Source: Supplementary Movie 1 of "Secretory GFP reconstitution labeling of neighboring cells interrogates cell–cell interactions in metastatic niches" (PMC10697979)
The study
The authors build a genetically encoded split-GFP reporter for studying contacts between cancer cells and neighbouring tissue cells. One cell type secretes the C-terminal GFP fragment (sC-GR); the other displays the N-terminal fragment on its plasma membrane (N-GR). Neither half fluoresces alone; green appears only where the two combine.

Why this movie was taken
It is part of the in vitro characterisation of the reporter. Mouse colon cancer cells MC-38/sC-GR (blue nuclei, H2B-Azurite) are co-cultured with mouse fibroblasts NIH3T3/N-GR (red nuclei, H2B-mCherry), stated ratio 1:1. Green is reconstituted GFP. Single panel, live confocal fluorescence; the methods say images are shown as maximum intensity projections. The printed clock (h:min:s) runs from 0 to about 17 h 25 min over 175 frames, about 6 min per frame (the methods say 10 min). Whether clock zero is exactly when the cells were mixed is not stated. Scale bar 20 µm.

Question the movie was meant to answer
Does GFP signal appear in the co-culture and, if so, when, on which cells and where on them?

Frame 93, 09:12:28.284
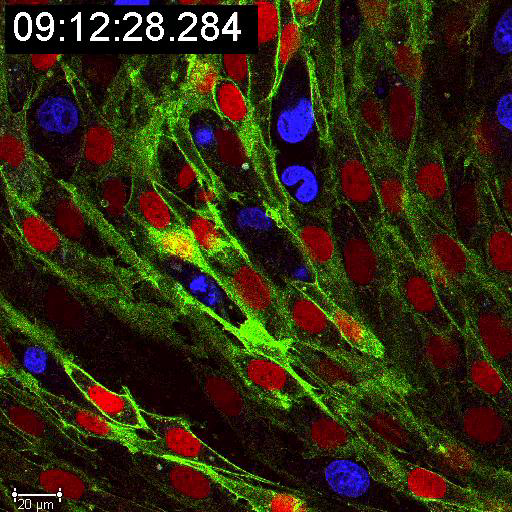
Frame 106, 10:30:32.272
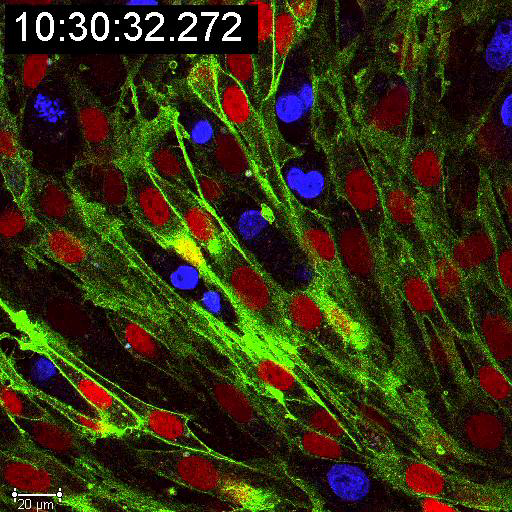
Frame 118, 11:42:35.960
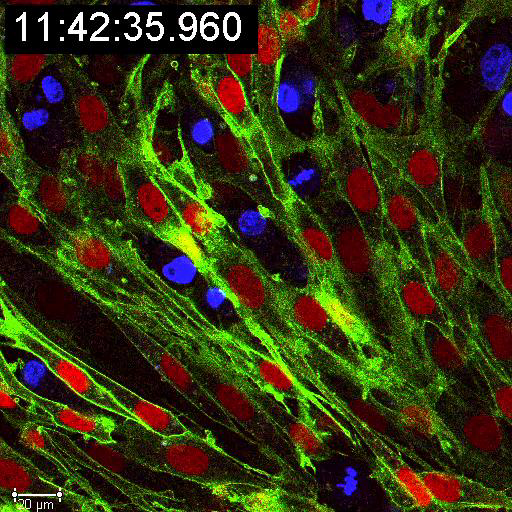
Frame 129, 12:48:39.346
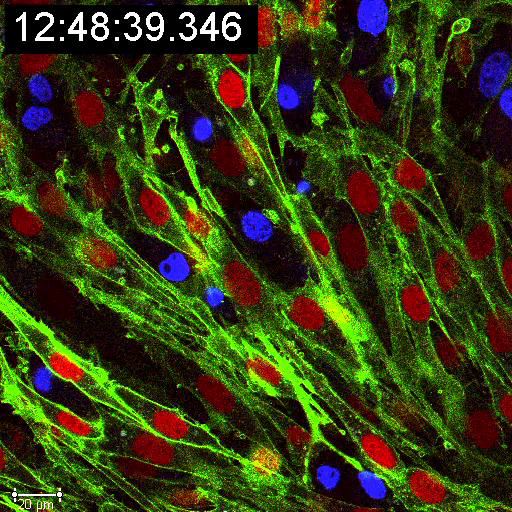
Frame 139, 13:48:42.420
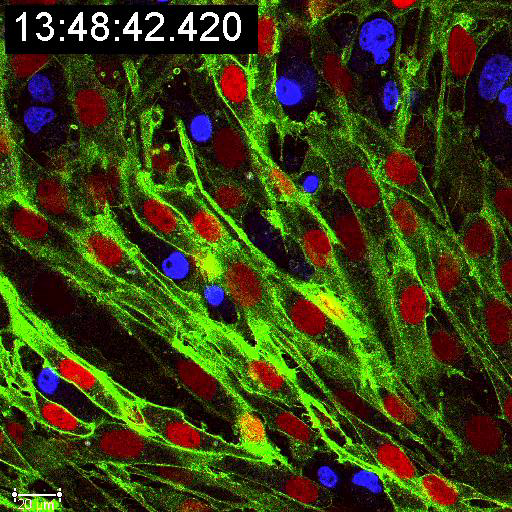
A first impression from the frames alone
A small GFP-positive ring stays with a cancer cell for hours, possibly membrane left by a fibroblast. A labelled process lies against this cancer cell at about 8.4-8.9 h. A compact GFP-rimmed body a few micrometres across is then seen beside the nucleus at about 9.2-9.4 h. It keeps its place next to the nucleus in nearly every sampled frame to about 13 h, with similar material there afterwards, while nearby ruffles turn over in minutes. It could be a shed fibroblast fragment stuck to or taken up by the cancer cell, a migrasome-like or trogocytosis-like remnant, or the tip of a process still attached out of plane. Pieces passed to secretors would be an unplanned route for GFP to leave the labelled cell.

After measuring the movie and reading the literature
A lasting fibroblast knob beside a cancer cell
In one movie a fibroblast arm touching one cancer cell pulls back and leaves a 5-micrometre glowing knob beside that cell's nucleus for about four hours, but the knob lies at the fibroblast border and nothing shows that the cancer cell took it.

Whether the body is physically attached to a fibroblast cannot be settled here: depth was lost in the maximum projection, no cancer membrane is labelled and nothing was cut or bleached. What follows concerns one body on one cancer cell, plus one similar body in a second movie.

The body is real. At about 8.3 h a fibroblast process lined with reconstituted GFP lies along a cancer cell, past its nucleus. Over the next hour the process shortens, its tip ruffles, and a compact knob remains beside the nucleus, joined to the fibroblast side by a thin bright line until about frame 94. It is about 4.8 µm across and present in all 43 frames from 94 to 136, about 4.2 h. Duplicate frames and drift do not explain it. Such persistence is uncommon among spots, yet 13 of the 16 longest-lived ones lie 11 px or more from a cancer nucleus, so it is not special to this contact.

Evidence about ownership is mixed. In frames 97-121 no bright link to a fibroblast is visible, and before mitosis the body follows the cancer nucleus's small movements. These favour a detached or captured piece. Against capture, 38-71% of its surroundings is fibroblast green, and around mitosis it stays put while the chromatin condenses and leaves the plane, then becomes broadly continuous with fibroblast membrane.

In Movie 2, a similar body stays 28-46 px from a fibroblast nucleus while the cancer nucleus moves from 33 to 142 px away, and its steps match the fibroblast better, though only slightly in x once field shift is removed. That body is also isolated in all 26 frames and may have crossed the cancer nucleus earlier, so it argues against lasting capture but leaves a loose fragment open. Sampled frames of Movie 3 show no clear case.

The paper shows this body unmarked in Fig. 2a at 10 h. Its flow cytometry finds no GFP gain in mCherry-negative cells (Supplementary Fig. 6), against frequent transfer but not against a rare fragment.

The likeliest reading, about 65%, is ordinary: the blunt tip of a shortened fibroblast process persisting at its edge; a loose fragment is about 25%. The nearest opened paper describes retracting fibroblast projections passing contents to cancer cells. Migrasomes are smaller. What is left as new is one long-lived knob, with no transfer shown and its cause untested.

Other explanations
(a) Shed fibroblast fragment lying between the cells, migrasome-like or plain debris, about 25%. For: no bright link in frames 97-121; the Movie 2 body has no bright link in 26 of 26 frames; free-looking rings are present in Movie 2. Against: the main-movie body later merges broadly with fibroblast membrane; 4.8 µm exceeds the 0.5-3 µm quoted for migrasomes in NRK cells.
(b) Fragment captured or engulfed by the cancer cell, about 7%. For: co-movement with the nucleus before mitosis; in Movie 2 a spot overlies the cancer nucleus in frames 69-71. Against: partly bordered by fibroblast green; not carried with the chromatin; the Movie 2 body does not leave with the cancer cell; no population-level GFP gain in mCherry-negative cells, which cannot exclude rare cases.
(c) Fibroblast knob pressed into a pocket of the cancer cell, about 2% as a distinct structure; needs depth data.
(d) Imaging artefact or bleed-through, under 1%: median green in blue nuclei is only 32-33 and the shape changes smoothly over dozens of frames.

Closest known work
Nearest opened: PMC8699393 (opened, passages). Fibroblast contents pass into SAOS-2 cancer cells from retracting cell projections. Same: a fibroblast projection retracts against a cancer cell. Different: it reports transfer of dye-labelled contents; here a discrete membrane knob persists and no transfer is shown. Left as new: only the description of one long-lived (about 4.2 h) GPI-GFP knob at such a contact.
PMC9023195 (opened, passages): migrasomes on retraction fibres, 0.5-3 µm in NRK cells, can be taken up by neighbours. Different: this body is larger, at a shortening front, and later merges with fibroblast membrane.
PMC7468259 (opened, passages): diffusible GRAPHIC; explains reporter GFP spreading on one partner's membrane; persistent bodies not found in the passages read.
PMC2927909 (abstract only): protrusion collapse on contact is the first step of contact inhibition of locomotion. Different: no residual knob mentioned in the abstract.
PMC6837525 and PMC9316567 (abstracts only): same projection-pumping system. PMC7956485 (abstract only): trogocytosis review including non-immune cells.

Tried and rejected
Co-movement with the cancer nucleus in the main movie as proof of capture: rejected, since movements are a few pixels and a shared boundary would give the same r. The main-movie red-nucleus track jumped cells. The automatic cancer-nucleus track failed after frame 136, replaced by a check. The first Movie 2 red track locked on wrong cells and there gave cancer-nucleus step r 0.78 (y) and 0.65 (x) against 0.25 and 0.01; a corrected track over frames 81-97 reversed the order. Isolation as proof of detachment: rejected, because in a maximum projection the same result arises from a thin link. Brightness decay not attempted because green saturates locally. Using Movie 2 as a second case of process retraction: dropped, origin unclear.

